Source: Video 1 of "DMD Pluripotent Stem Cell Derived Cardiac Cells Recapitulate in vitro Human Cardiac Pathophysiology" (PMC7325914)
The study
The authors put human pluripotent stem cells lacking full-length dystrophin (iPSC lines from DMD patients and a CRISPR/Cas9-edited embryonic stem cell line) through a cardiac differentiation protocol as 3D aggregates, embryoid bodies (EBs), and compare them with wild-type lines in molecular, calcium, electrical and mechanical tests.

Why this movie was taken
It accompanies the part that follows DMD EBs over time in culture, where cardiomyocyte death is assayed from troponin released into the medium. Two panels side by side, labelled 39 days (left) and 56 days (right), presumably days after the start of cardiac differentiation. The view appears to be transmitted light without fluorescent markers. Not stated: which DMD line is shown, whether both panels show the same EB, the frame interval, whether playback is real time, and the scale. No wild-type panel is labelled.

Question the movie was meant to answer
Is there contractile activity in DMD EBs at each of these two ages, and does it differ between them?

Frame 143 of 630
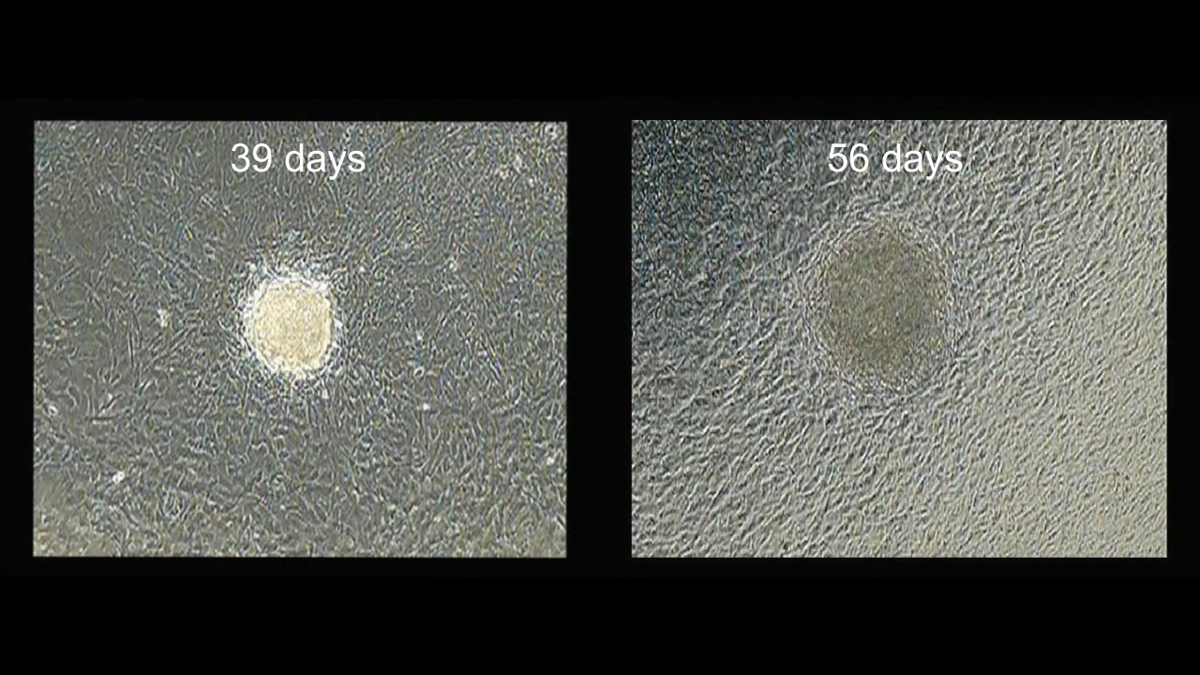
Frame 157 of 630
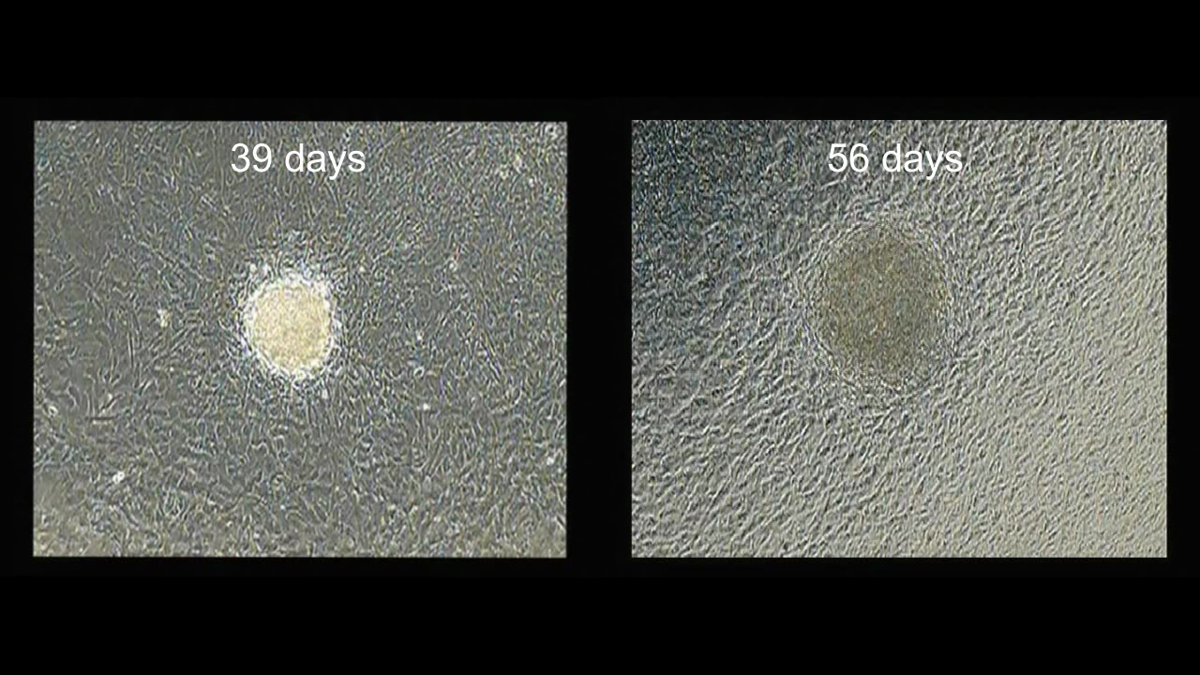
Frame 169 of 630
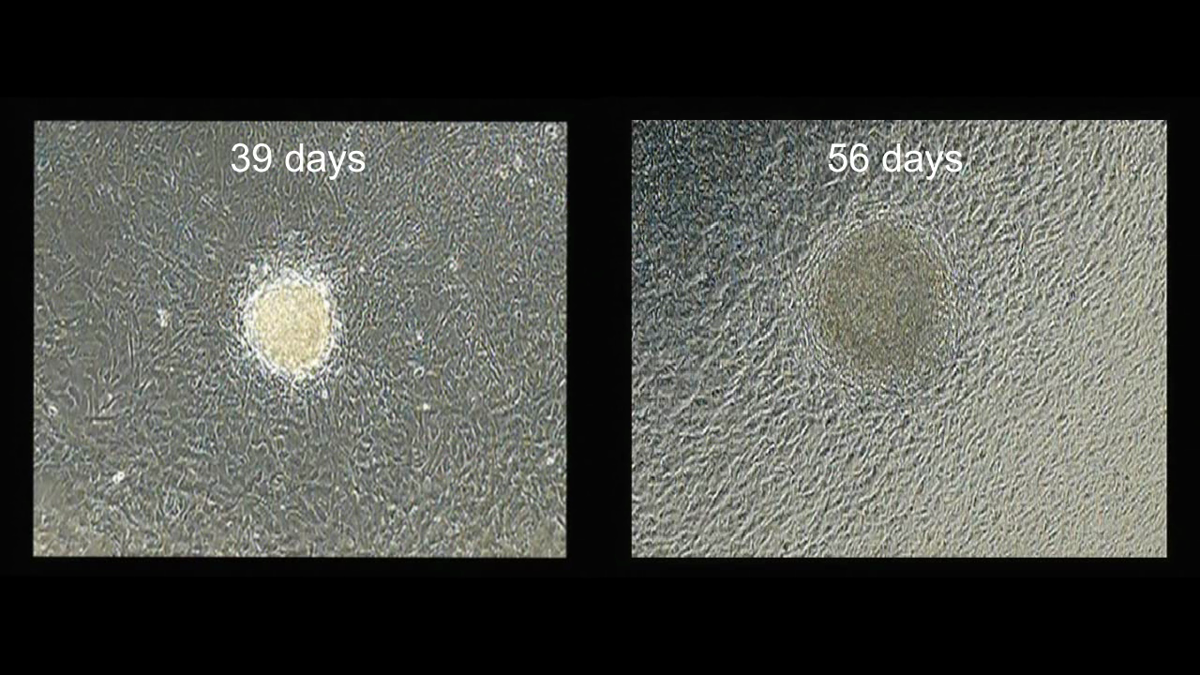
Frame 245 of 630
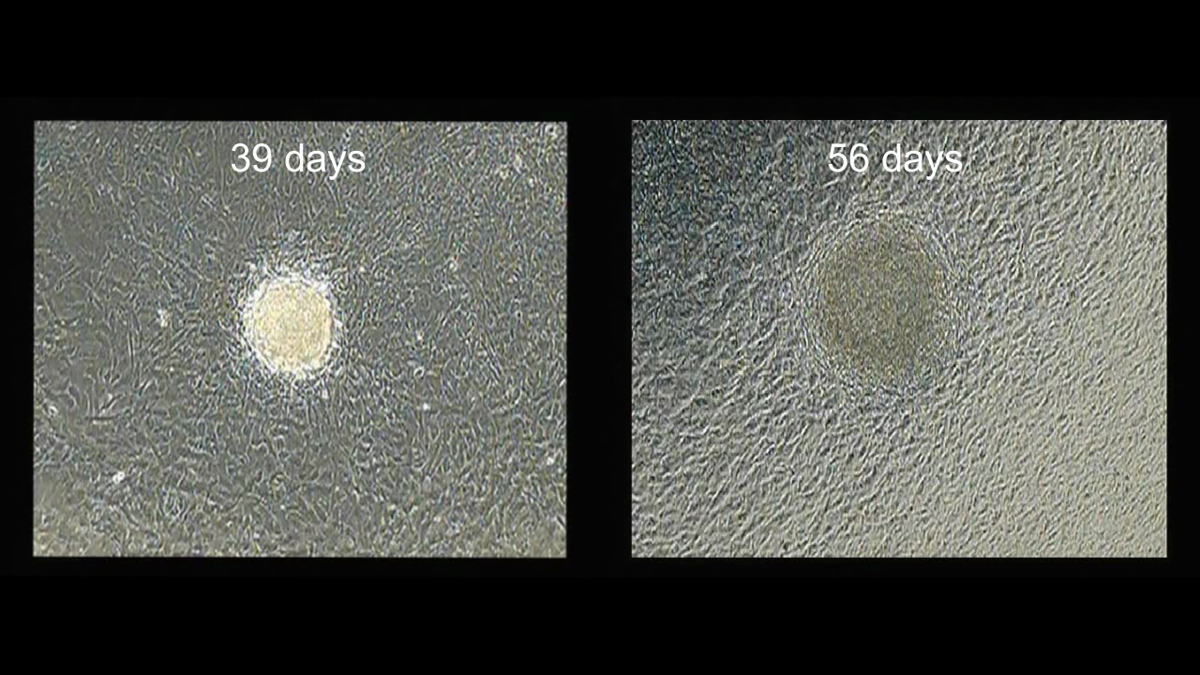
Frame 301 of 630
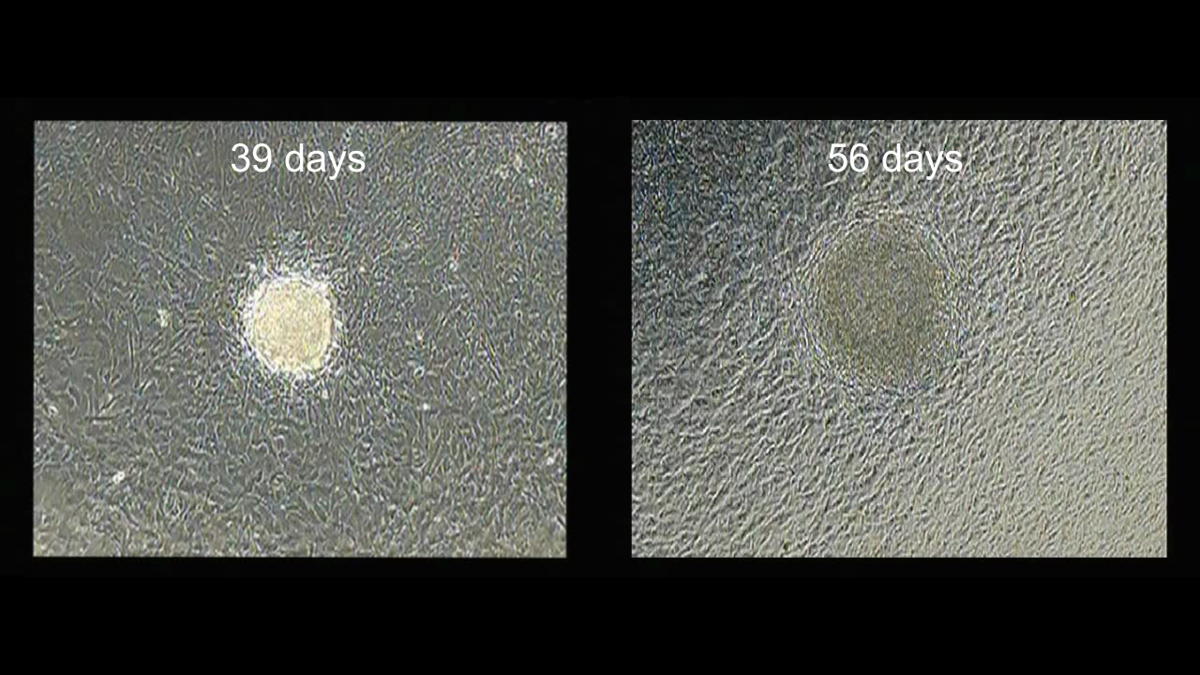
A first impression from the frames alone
At 56 days the EB contracts strongly but rarely: one whole-EB twitch, then more than 460 quiet frames. Seen: after about 138 still frames, the whole margin draws in by roughly five percent of its radius and the core darkens. The EB relaxes by about frame 169 and does not contract again. The later pause is more than three times the quiet visible before the twitch, so a steady rhythm with the shorter interval is excluded, although the pause before the movie is unknown. Inference: the ability to shorten and the frequency of excitation have come apart. Enough living, coupled cardiomyocytes remain to squeeze the aggregate, but they are rarely triggered. Failing or sparse pacemaker cells, exit block between them and working cells, or bursts separated by long pauses could each do this. Progressive cardiomyocyte loss alone would more simply predict weaker beats. One event in one EB is weak evidence. A 56-day clip that ended early and was held on its last frame would also look quiet.

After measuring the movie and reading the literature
Older dystrophin-lacking heart cluster beats once in film
In the one clip available, a 56-day-old cluster of dystrophin-lacking heart cells squeezes once as a whole and then stays still for the rest of the film; this fits the slow beating and preserved contraction already reported for such cells, and the idea that its pacing has failed while its strength survives is untested.

What cannot be tested comes first. There is one 56-day cluster, one beat and no other movie; no pacing, wild type, raw file or stated frame interval. The cause of the silence is therefore open.

What is seen is solid. The margin of the 56-day cluster is still until about frame 137, draws in to about 6 % mean radial strain by frame 149, and has largely relaxed by 169. A strain fit to every decoded frame finds no second contraction: in the later quiet stretch, keyframe jumps excluded, the deepest value is -0.009 %, and no margin sector shows a coherent event. The same fit finds all three beats of the 39-day cluster, each near 0.9 % strain, and recovers an injected 0.2 % contraction, although the injection came after compression and so flatters the limit. The core darkens slightly.

The footage is probably live, not certainly. Compression hides sensor noise. Small brightness steps limited to the right panel continue to frame 541, and the margin keeps creeping outward; a single held frame should do neither. But the steps are faint, two coincide with keyframes, and no frozen panel exists for comparison. I put a held clip at about 20 %.

The first reader's inference reaches further than one beat allows. At least 138 quiet frames before and 490 from onset to the end are lower bounds; a regular but extremely slow rhythm fits as well as an irregular one. Enough coupled cells remain to squeeze this cluster. That excitation has failed while shortening is preserved is not shown.

Several results speak against anything special. The source paper finds no mean rate difference between mutant and wild-type clusters, no difference in arrhythmic events in patch clamp, and lower force in mutants, so 'strong' here means visible strain only. It also already says that cell death in these clusters is 'not correlated with loss of contractility', reports slower and more variable intervals, and plots one mutant cluster near zero to five beats per minute.

Elsewhere, patient-derived cardiomyocytes fire slowly, non-dystrophic iPSC clusters fall silent on the plate while still responding to calcium, and slow ventricular cultures are described. Dystrophin loss is not needed to explain rarity.

What remains is a small descriptive point: in the video cited to show that clusters 'kept beating', the 56-day cluster beats once while the 39-day one beats three times. The panels may be different clusters under different optics. Longer recordings with pacing, in mutant and isogenic clusters, would decide whether it matters.

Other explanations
1. Culture-age quiescence or maturation independent of dystrophin: human iPSC-CM clusters on plate lose spontaneous Ca2+ spikes but respond to raised Ca2+; slow ventricular iPSC-CM wells, correlated with MLC2v. Against: EBs in the first study kept 0.24 Hz over 4 weeks. No WT filmed, so not separable; about 40 % as a contributor. 2. Recording conditions such as cooling: both panels beat slowly relative to the AFM means. Against, for the 39-day panel only: its intervals did not lengthen (about 204, then 196 frames). Untested at 56 days; about 20 % as a contributor. 3. Clip ended early and was held: for, heavy compression, two recordings assembled, no frozen control. Against, right-panel-only brightness steps to 541 and slow creep of the margin. About 20 %. 4. Stage knock or refocus: against, inward motion centred on the EB, far background <0.1 px; <2 %. 5. Progressive cardiomyocyte loss as the cause of rarity: troponin release is reported, but the link is untested.

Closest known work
NEAREST: PMC7325914 (source, opened): same EB system; late beating, preserved contractility despite death, slow variable intervals. Left as new: only the count and size of beats in this clip (1 against 3; 6.3 % against 0.9 % strain). PMC6378185 (opened, passages): DMD iPSC-CMs fire at 17.6-21.6 bpm against 47.4 in control, lower If in the male line; differs in being cells, not aged EBs. PMC4710702 (opened, passages): non-DMD iPSC-CM clusters go silent on plate yet respond to raised Ca2+; differs in genotype and readout. PMC11221812 (opened, passages): slow and fast ventricular iPSC-CM phenotypes to day 61; no dystrophin. PMC9403515 (opened, passages): DMD organoids to day 93, beating frequency to day 28. PMC6773847 (opened, passages): beat rate variability and drug-induced slowing in hESC/hiPSC EBs. Pioner et al. 2020 is known to me only through the source paper's citation.

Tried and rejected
First dense-flow run over all frames returned nothing; replaced by sampled flow and an every-frame strain fit. Small right-panel events near 113-125, 257, 395 and 509 were checked as minor contractions: panel-wide brightness steps, no coherent EB strain. A flickering spot at the right edge showed no moving object that could prove live footage. Jumps at 301 and 601 are codec keyframes. Background 'drift' in both panels jumps at keyframes and is not trusted as motion. Comparing strain between panels as force was rejected: optics, scale and EB identity differ. My earlier suggestion of rest-dependent strengthening is dropped: no beat pair exists at 56 days to test it.

